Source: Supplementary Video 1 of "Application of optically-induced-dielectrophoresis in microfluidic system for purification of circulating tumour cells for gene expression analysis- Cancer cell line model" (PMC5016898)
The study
The authors build a chip in which light projected onto a photoconductive layer, under an AC voltage, creates local electric fields that exert force on cells (optically induced dielectrophoresis). They test it for separating human PC-3 prostate cancer cells, spiked into donor blood, from leukocytes left after a first depletion step.

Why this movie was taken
It is one of three clips accompanying the figure on the isolation procedure; the caption does not say which step it shows. It appears to be light-field microscopy of the T-junction (main channel 1000 µm wide, side channel 400 µm wide, opening at the bottom). Cells are in sucrose solution. The yellow area is probably the projected light bar (nominally 150 µm wide, moved at 100 µm/s); hollow circular light images (inner diameter 40 µm, moved at 50 µm/s) are also used in the procedure. Operating voltage 8 V, 100 kHz. No fluorescence colours are evident in the supplied frames. No clock or scale bar; frame interval not stated.

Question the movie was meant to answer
How do the cells at the junction respond to the projected light images?

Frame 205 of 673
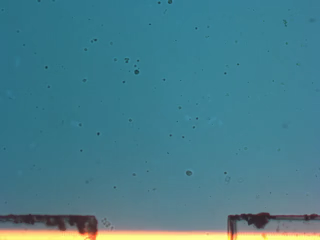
The stained suspension is first used to choose a target, and the stains identify cells that size alone could not. One large, strongly stained cell, probably EpCAM-positive, drifts about 350 µm along the main channel and halts opposite the side-channel mouth, so the flow has been stopped. In the next view, probably CD45, it keeps only its own marker's signal, while most of the roughly 50 nucleated bodies and the cluster at the mouth corner are positive. The third view, probably Hoechst, shows nuclei in all of them. The views are unlabelled; the marker names follow a later protocol from the same group (PMC6266761). On that reading the target is very likely a PC-3 cell among leukocytes. A second large nucleated cell is CD45-negative, with less than a tenth of the target's EpCAM signal, so its identity is uncertain.

In bright field the large cells are about 15 µm across and the leukocytes roughly 5–10 µm. Where light falls on the photoconductive layer, the AC voltage drops across the liquid and makes a steep local field. An intact cell, with an insulating membrane around an ion-rich cytoplasm, should polarise more than sucrose and be drawn to light; leaky cells should respond weakly. Force grows with the cube of radius and drag only with radius, which should favour large cells, although SW620 cancer cells and Jurkat leukocytes did not differ significantly in one such test (PMC7438881).

The bar lies across the side channel, and the cells do not yet gather at it.

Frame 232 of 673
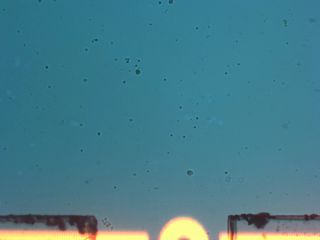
The suspended cells have not yet responded, although the light pattern near them has been rearranged. The bar across the side-channel mouth parted in the middle, and a ring of light then entered through the gap with its leading edge at the mouth. Scaled to the channel, the ring is roughly 150 µm across, with a dark core consistent with the 40 µm opening; no cell is recognisable in the visible part of the core.

The nearest large cell, a likely PC-3 cell, remains about 130 µm ahead of the ring. It and its small neighbours stay in place apart from a shared shift of a few micrometres, probably residual flow, since a pull toward light should differ with size and distance. That fits a field gradient confined to the edge of the light, too weak to reach this cell.

The small cluster at the mouth corner also stays put despite lying beside the bar. Its cells may be adherent or leaky and weakly polarised, although the frames cannot confirm that the voltage is on.

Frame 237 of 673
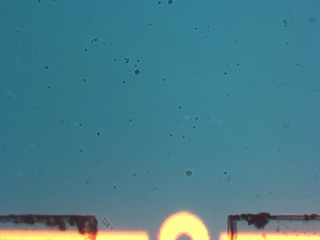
The cells still show no response of their own, although the ring of light has moved about 15 µm into the main channel. The likely PC-3 cell ahead of it shifts only 1–2 µm. Large and small cells farther away share nearly the same slight shift, so drift explains it better than a pull on this one cell. About 115 µm still separates the cell from the ring's edge, mostly because the ring has advanced.

A very faint small body lies closer, roughly 15 µm from the advancing edge, and barely moves either. If it is suspended, either the field there is still weak or the body is too small or too poorly polarised for the force to beat drag. Debris on the chip floor would look the same.

The corner cluster also stays put. The ring's core is more exposed but holds no recognisable cell, so its selectivity remains untested until it reaches the large cell.

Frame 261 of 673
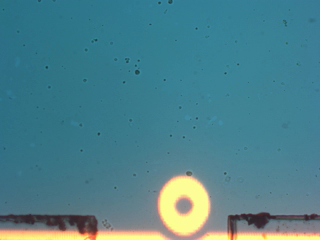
The likely PC-3 cell has only now come within reach of the light's edge, and it has not visibly been pulled or pushed. The ring advanced about 110 µm and its rim now touches the cell's near side, yet the cell stayed within 1–2 µm of its earlier place. Even across the final 30 µm it made no jump toward the light. Either the strong gradient is confined to a few micrometres around the rim, or the force is too weak to overcome drag or adhesion to the floor. Contact alone cannot separate these, and the rim hides part of the cell.

A tiny body now beside the ring's flank also held its place, as expected if very small bodies feel little force, though it could be stuck debris. On the opposite flank a small elongated body turned and shifted several micrometres. It began turning while the ring was still distant, so tumbling in residual flow is likelier than alignment by the field.

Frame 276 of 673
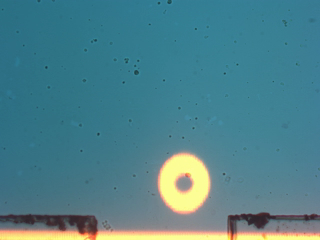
The likely PC-3 cell lets the ring's leading edge pass over it instead of being pushed ahead or carried along. The ring advances about 70 µm, and the cell crosses nearly the whole lit band to reach the leading side of the dark core. It stays within roughly 3–5 µm of its earlier position, only slightly more than the drift of neighbouring cells. The small extra shift toward the core is too close to measurement error to call capture.

Within the band, a nearly uniform field would exert little net force, but its edge should have tugged a strongly polarised cell. Weak force, adhesion to the floor or an absent voltage could explain the result. The operator may simply be placing the ring around the cell; a real test would come when the core's far edge reaches it.

On the ring's flank, the small elongated body keeps turning and slips several micrometres backward while a neighbouring speck holds. Local flow or a loose tether is plausible.

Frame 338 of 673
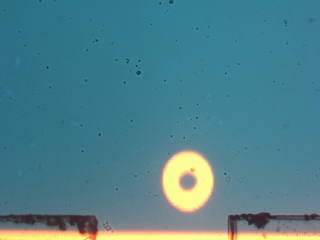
The likely PC-3 cell now shows the first movement of its own. For most of the interval it sat at the leading inner edge of the ring, half over the dark core, and held its place within a few micrometres even when the ring stepped about 10 µm sideways. Then, with the ring at rest, it moved roughly 20 µm out of the core and entirely into the lit band, where it looks rounder. Cells and specks outside the ring shifted only 1–2 µm in that time, so bulk flow does not explain it.

A pull into light fits an intact, strongly polarised cell moving up the field gradient. The abrupt onset after a long wait suggests that the voltage was switched on just then, though the frames cannot show this. It also means that adhesion, offered earlier to explain the cell's stillness, is now unlikely. The cell left the core, so the light itself probably holds it, though whether it will follow a moving ring is still untested.

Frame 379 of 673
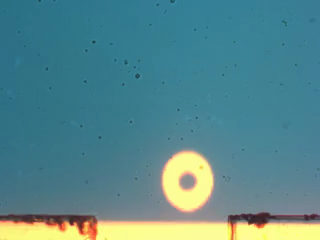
The leukocyte cluster at the mouth corner is now drawn into light, the first clear sign that CD45-positive cells are attracted too. With the bar at rest, its cells move roughly 15–20 µm into the lit edge one after another, nearest first, so the cluster stretches and loosens. It had lain almost still beside this edge, and it starts soon after the likely PC-3 cell's jump, which fits a voltage switched on at about that time. Firm adhesion, suggested earlier, looks wrong.

The likely PC-3 cell moves about 20 µm farther from the core, then stops near mid-band, as expected if the pull fades away from the ring's inner edge. Afterwards it creeps about 15 µm, mostly along the band toward the side channel. Suspended bodies meanwhile swing along the main channel by up to about 20 µm and back, so the cell is already steadier than its free neighbours. They also drift a few micrometres toward the mouth, and more near it, which fits weak flow into the side channel.

The bar then begins to advance. Its first step coincides with a sudden shared shift of all free bodies, perhaps a gap in the recording, so it gives no reliable speed. Whether the PC-3 cell follows a moving ring remains untested.

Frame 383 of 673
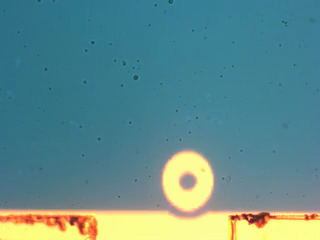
The likely PC-3 cell is sliding along the lit band rather than leaving it, which fits light confining it across the band but only weakly along it. With the ring at rest, it moves about 10 µm toward the side channel while keeping nearly the same distance from the dark core. Its path follows the band's curve away from the ring's midline, whereas suspended neighbours drift several micrometres the other way along the main channel and toward the mouth. Drift alone therefore does not explain its path, although local electrically driven flow could contribute.

The bar advances about 30 µm to the ring's edge, leaving a dark crescent that keeps the two lit regions separate. Such a gap probably preserves a gradient that discourages crossing, but no cell tests it here. A speck just ahead of the bar moves about 12 µm toward it, farther than most neighbours; attraction and faster flow at the mouth both remain possible. A few bodies stay fixed, probably stuck to the floor.

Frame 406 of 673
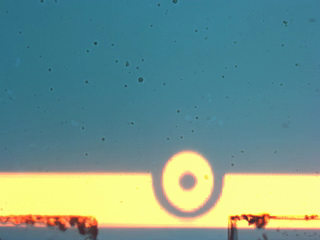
The likely PC-3 cell remains confined across the lit band while fluctuating flow probably moves it along that band. With the ring at rest, it slides about 25 µm toward the side channel at nearly constant distance from the dark core, then backs up several micrometres. Suspended bodies in the main channel show a smaller swing toward the mouth and back at about the same time, so flow probably contributes more to the earlier slide than the last note allowed. Confinement by a radial field gradient still fits, but is not proven.

The bar advances about 115 µm and bends around the ring, leaving a dark gap roughly 30 µm wide that keeps the PC-3 cell's light separate. In a later version of the method, such a dark belt was designed to keep surrounding cells from joining the target (PMC6266761). The bar overtakes small bodies rather than sweeping them ahead. Two of them, CD45-positive leukocytes, end up roughly 20–25 µm toward the side channel, which fits attraction into the oncoming light with some help from flow. No recognisable large cell yet tests the bar.

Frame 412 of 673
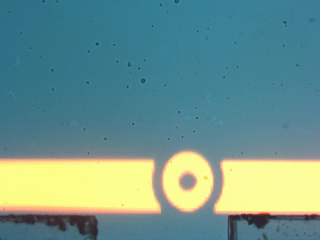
The likely PC-3 cell now resists a flow that moves its free neighbours, the best evidence so far for radial confinement by light. Suspended bodies swing back along the main channel and then forward, by up to about 15 µm for the unlit large cell of similar size, yet the ring's cell stays within a few micrometres. Because it sits beside the core, this flow runs almost across the lit band, so its stillness fits a restoring force at the band's edges. Slower flow near the floor could contribute.

The bar advances about 45 µm and splits on the ring's side-channel flank, keeping the two lit regions separate. One small body beyond the mouth's corner enters the bar and ends roughly 15 µm toward the side channel, farther than nearby bodies; attraction into light or local flow could explain this. Another slips about 10 µm toward the bar's trailing edge. Whether that edge drags bodies along remains untested, as does the ring's ability to carry its cell.

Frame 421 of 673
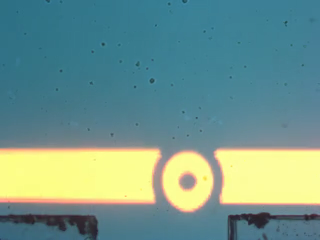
The likely PC-3 cell withstands a stronger test of radial confinement. A pulse of flow carries the unlit large cell about 27 µm along the main channel, then nearly stops, and most small bodies move 10–20 µm the same way. This flow would push the ring's cell outward across the lit band, yet it stays within a few micrometres, which strengthens the case for a restoring force, though slower flow at its depth could help.

The advancing bar now treats small bodies differently. One moves about 10 µm inward as the leading edge crosses it, then slows, as attraction confined to the edge gradient predicts. Another, still ahead of the light, moves about 12 µm away from it, perhaps through local flow or weak repulsion. Inside the bar, one small body keeps pace with the trailing edge for roughly 27 µm, the first sign of transport by light, while another is left behind. Polarisability, size or height above the floor could explain the difference. The ring is still at rest, so its carrying ability remains untested.

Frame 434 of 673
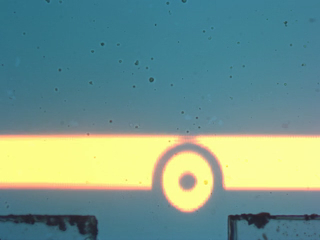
The advancing bar now drives small bodies in opposite directions, so they probably differ in polarisability or in height within the flow. One holds nearly still ahead of the bar, then moves about 15 µm inward as the edge reaches it, as attraction at the edge predicts. The body that retreated earlier keeps going, moving about 40 µm and staying roughly 40 µm ahead of the edge. Its nearly stationary neighbours argue against bulk flow alone. Repulsion of a weakly polarised cell is possible, but at that distance electrically driven circulation is just as plausible.

Inside the bar, the same small body follows the trailing edge for another 45 µm or so, strengthening the case for transport by light. One nearby manages only about 20 µm, so capture varies.

The likely PC-3 cell slides about 13 µm along its lit band toward the side channel at almost constant distance from the core, while the unlit large cell ends near its starting place after a brief swing. The bar's halves join beyond the ring but leave a dark moat around it. With the ring at rest, the cell's transport remains untested.

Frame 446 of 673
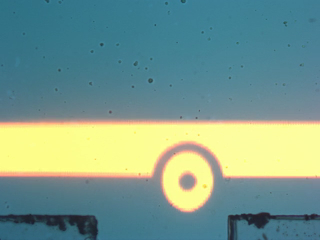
The advancing bar now sorts small bodies into at least three behaviours, probably through differences in polarisability, size or height. Bodies crossed by its leading edge move roughly 13–24 µm inward. One makes most of its move as the edge passes, then slows, again fitting attraction confined to the edge gradient. The retreating body moves another 29 µm or so ahead, slowing as the bar slows while the gap settles near 30 µm. That coupling favours repulsion or field-driven circulation over random drift; a neighbour slightly farther ahead moves about 15 µm toward the bar instead.

Two bodies follow the trailing edge for about 25–30 µm, so the one that lagged earlier is being carried too. Another barely moves and is left behind in the dark, as expected where drag or adhesion wins.

The likely PC-3 cell slides about 12 µm along its lit band at constant distance from the core, while the unlit large cell swings back and forth. The ring is still at rest, so carrying remains untested.

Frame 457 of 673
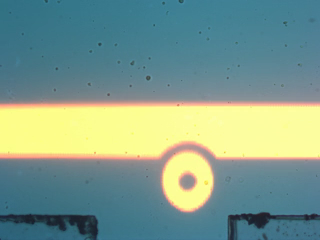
The advancing bar now collects leukocytes at its edges, so at least some CD45-positive cells respond strongly enough to light to be carried. Inside it, one body first moves about 7 µm backward to meet the trailing edge, then reverses and travels roughly 27 µm forward with it, as expected if the edge gradient pulls it back into light. Two others, both clearly CD45-positive, follow that edge for about 50 µm. At the leading edge, one body rides forward about 35 µm, while a neighbour slips inward.

The retreating body, nucleated but only faintly CD45-stained, moves another 53 µm, matching the bar at a gap of roughly 30 µm. This further disfavors random drift, but repulsion and field-driven circulation remain possible. Magnetic beads left from CD45 depletion could also matter if they were used here, since beads weaken the pull on leukocytes in other work (PMC7438881).

Two faint, pale bodies are left in the dark, perhaps leaky cells or material stuck to the floor. The likely PC-3 cell slides about 11 µm back along its stationary band, toward the main channel. The unlit large cell shifts about 10 µm, partly away from the bar and more so than its neighbours; whether it will be repelled or captured is untested.

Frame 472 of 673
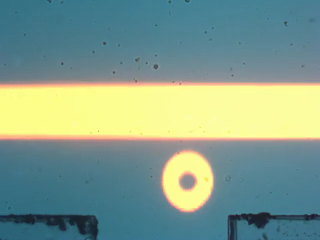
The unlit large cell now clearly retreats from the approaching bar, unlike the ring's cell, which moved into light. It also stained differently: CD45-negative but with very little EpCAM signal, so it may be a PC-3 cell that expresses or retains little marker, a damaged cell, or another cell type. It travels about 35 µm away and 23 µm along the channel, speeding up as the gap closes from about 80 to 55 µm. Most neighbours retreat only 4–15 µm, so shared flow cannot explain it all. Dead monocytes show very weak negative polarisation or none (PMC5713632), which would hardly drive a retreat at this distance; field-driven circulation at its height is at least as plausible. The small retreating body moves another 68 µm or so, still about 30–35 µm ahead.

Other bodies are attracted. Two move roughly 15–20 µm toward the bar and enter its leading edge, while another rides that edge for about 65 µm. Inside, one body shifts little mid-band, then moves about 10 µm forward as the trailing edge nears, again placing the force at the edges. Several others, including CD45-positive leukocytes, follow that edge for 60 µm or more.

The bar has cleared the ring without dislodging its likely PC-3 cell, which slides about 11 µm along the band toward the main channel. Carrying remains untested.

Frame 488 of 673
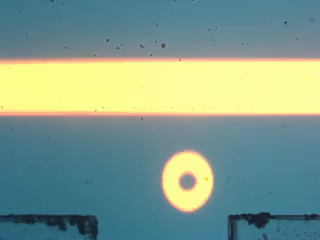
The approaching bar now drives a mixed group ahead of it, and electrically driven circulation looks likelier than it did. The unlit large cell retreats about 64 µm, moving fastest as the bar speeds up late in the interval, though the gap narrows to roughly 43 µm. The small retreating body covers about 75 µm, and others of several sizes move 40–50 µm, among them a brightly CD45-positive leukocyte pair as well as faintly stained cells. Other CD45-positive cells are drawn into the same bar, so cell type alone does not decide the direction. Since repulsion should favour large cells, the weak dependence on size and type suggests shared fluid motion. One small body instead drifts about 10 µm toward the bar, so height in the circulation or polarisability still matters.

Attraction persists at the edges. One body rides the leading edge for about 70 µm, while another enters the light and then stays nearly still mid-band. Several follow the trailing edge just as far, but one slips about 10 µm behind as the bar accelerates, yet keeps moving with it, as expected if drag briefly outpaces a pull reaching slightly beyond the light.

The likely PC-3 cell barely moves in its stationary ring.

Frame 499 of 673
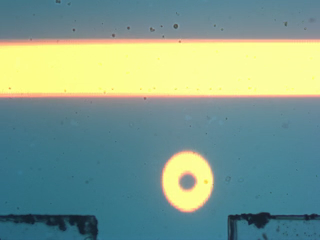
The unlit large cell, with its faint EpCAM signal, now retreats in step with the bar, so whatever drives it outward balances drag about 40 µm ahead of the edge. It moves about 58 µm away while the bar advances about the same distance, and drifts roughly 35 µm along the channel. Four or more small bodies retreat nearly as far, again favouring electrically driven circulation over size-dependent repulsion.

One dark small body, a brightly CD45-positive leukocyte, leaves this group: the edge closes on it from about 55 to 15 µm. It also drifts only half as far along the channel as the large cell, so it probably lies in slower fluid nearer the floor. Another reverses roughly 25 µm inward into the light. A body riding the leading edge travels about 55 µm with almost no channel drift, which fits a strong grip near the floor. Several others keep following the trailing edge.

The ring's cell slides about 9 µm along its band toward the side channel, still confined radially.

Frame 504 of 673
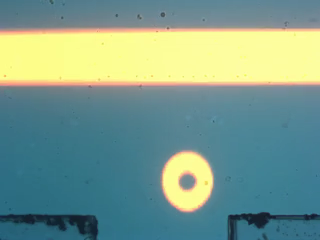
The likely PC-3 cell in the ring now resists a push toward the dark core, so confinement appears to act from both sides of the lit band. Early in the interval a pulse of flow shifts many suspended bodies along the main channel, some by about 40 µm; earlier pulses had pushed outward. The ring's cell keeps nearly the same distance from the core, slides about 18 µm toward the side channel, then returns most of the way, as expected if light grips it across the band but weakly along it.

The unlit large cell again retreats about 36 µm, staying roughly 40–45 µm ahead of the bar. The dark CD45-positive leukocyte that had also been moving away meets the edge instead, moves about 24 µm inward and then nearly stops, fitting attraction confined to the edge gradient. One cell can thus retreat at a distance and be captured at contact, which favours circulation over repulsion for its retreat. The leading-edge rider keeps pace but drifts about 37 µm along the channel, so my inference of a strong grip near the floor was too strong: the edge mainly holds it crosswise. Many bodies still follow the trailing edge.

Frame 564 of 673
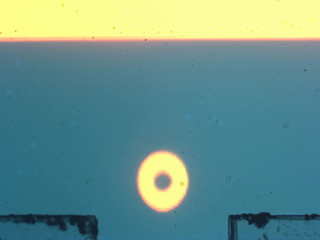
The likely PC-3 cell is finally carried by the ring, answering the question left open in earlier notes. Once the ring starts along the main channel, the cell travels about 73 µm with it, nearly matching the ring's roughly 75 µm. It keeps almost the same distance from the core on the trailing side, apart from a possible lag of a few micrometres at the start. Visible suspended specks shift only a few micrometres meanwhile, so bulk flow cannot explain the transport. A pull into light at the band's edges fits, and only a strongly polarised, probably intact cell should keep up this well.

Near the end of the bar's run, a small, faintly CD45-stained body that had been retreating ahead of it is overtaken. It moves roughly 35 µm into the light within a few frames, then stays there. Its retreat was therefore not lasting repulsion: circulation probably pushes it at a distance, while attraction wins at the edge. Small bodies follow the trailing edge for about 135 µm. When the bar stops, two that had trailed just outside the light move roughly 15–20 µm inward, so drag sets how far they lag.

The unlit large cell leaves view before it meets the bar, so its own response at the edge remains unknown.

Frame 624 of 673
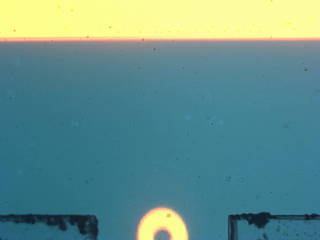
The likely PC-3 cell is carried into the side-channel mouth, completing the step that the ring seems designed for: light grips it across the band while drag slides it along the band to the rear. As the ring advances about 170 µm, the cell travels only about 95 µm with it and swings roughly 40 µm sideways, from the flank to the trailing arc. Most of this lag comes with the ring's early fast run; later the cell keeps pace more closely. It stays at nearly the same fractional depth between core and outer rim, so it has not begun to escape.

Specks near the mouth drift about 10–25 µm the same way, so flow helps only slightly. A tiny speck enters the core, is crossed by the trailing arc and stays behind, fitting selectivity for large, polarisable cells, although stuck debris would behave alike.

Beside the resting bar, bodies hold their distance from its edge while drifting along it, again showing crosswise grip.

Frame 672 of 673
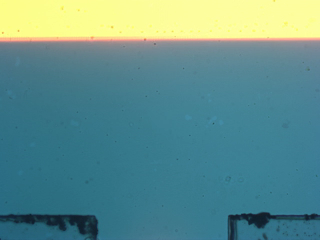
The likely PC-3 cell now travels as fast as the ring and rides out of view into the side channel, so a balance between optical pull and drag has been reached. While visible, it covers roughly 63 µm, matching the ring, and stays about 25 µm inside the outer rim. It also slides several micrometres along the trailing arc, closer to the rearmost point. A cell gripped across the band but weakly along it would settle there: drag first slides it rearward, then the outer-edge gradient pulls it forward. Delivery beyond the mouth is not shown.

Free specks near the mouth move only about 10–20 µm in the same direction while the cell is visible, then largely swing back after it leaves. Flow therefore gives at most modest help and does not deliver them to the side channel, which fits selective transport of one cell. Their different positions relative to light limit that comparison.

Bodies at the resting bar swing along its edge but keep their crosswise positions, again fitting weak grip along light.

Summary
The movie opens with unlabelled stains, probably EpCAM, CD45 and Hoechst. They pick out one large EpCAM-positive, CD45-negative, nucleated cell, very likely PC-3, among mostly CD45-positive leukocytes, as flow stops (before 205). Light makes the photoconductive layer locally conductive, so the AC field concentrates in the liquid above it, and an intact cell should be drawn up the gradient at light edges. The ring crossed the target with little effect (261–276), then the cell moved out of the dark core into the lit band (by 338). A leukocyte cluster began entering the resting bar soon afterwards (341–375), so the voltage probably came on at about then. The target stayed confined across the band while sliding along it, despite flow pulses (406–504). Meanwhile the bar swept the main channel (about 379–529), carrying many leukocytes at its edges, leaving some bodies behind and driving others ahead. The ring then carried its cell along the main channel (by 564), into the side-channel mouth (by 624) and out of view (before 672).

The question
The movie largely answers this. The target enters light (338), stays confined while flow moves free neighbours (412–421, 504), and travels with the ring into the side channel (564–672). Leukocytes respond too: the bar gathers many at its edges (434–504), while a dark gap around the ring keeps them from the target's light. Separation therefore appears to come from independent light images, with the target chosen by its stains, rather than from size alone. The other clips show later and similar steps: one, at the same junction, has a single cell carried about 450 µm down the side channel just inside a bar's trailing edge, though nothing there proves it is this cell. Marker names are inferred, no voltage record is shown, and only one target is captured here.

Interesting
1. Two large cells of similar size behave differently: the target enters light (338), while a CD45-negative cell with less than a tenth of its EpCAM signal retreats about 40 µm ahead of the bar (472–504). A leaky membrane is possible, but a CD45-bright pair retreats too, and two small bodies that had moved away were later captured at the edge (499–504, 521–525). Circulation at a distance with attraction at contact is the better guess, with moderate confidence. Viability dye and tracer beads over a range of frequencies would test it.

2. CD45 status does not predict the response: CD45-positive cells are carried, drawn in or driven ahead (434–504). Height above the floor, damage, or depletion beads still bound to leukocytes could explain this; beads weaken the pull on leukocytes in other work (PMC7438881). The variation is clear; its cause is not. Bead labelling with escape-speed measurements would help.

3. Light grips the ring's cell across the band but weakly along it, and drag slides it to the rear arc (564–672). I am fairly confident. Gentle orientation-dependent retention could matter for cell recovery; varying ring speed and shape, then checking viability and stress-gene expression, would test it.

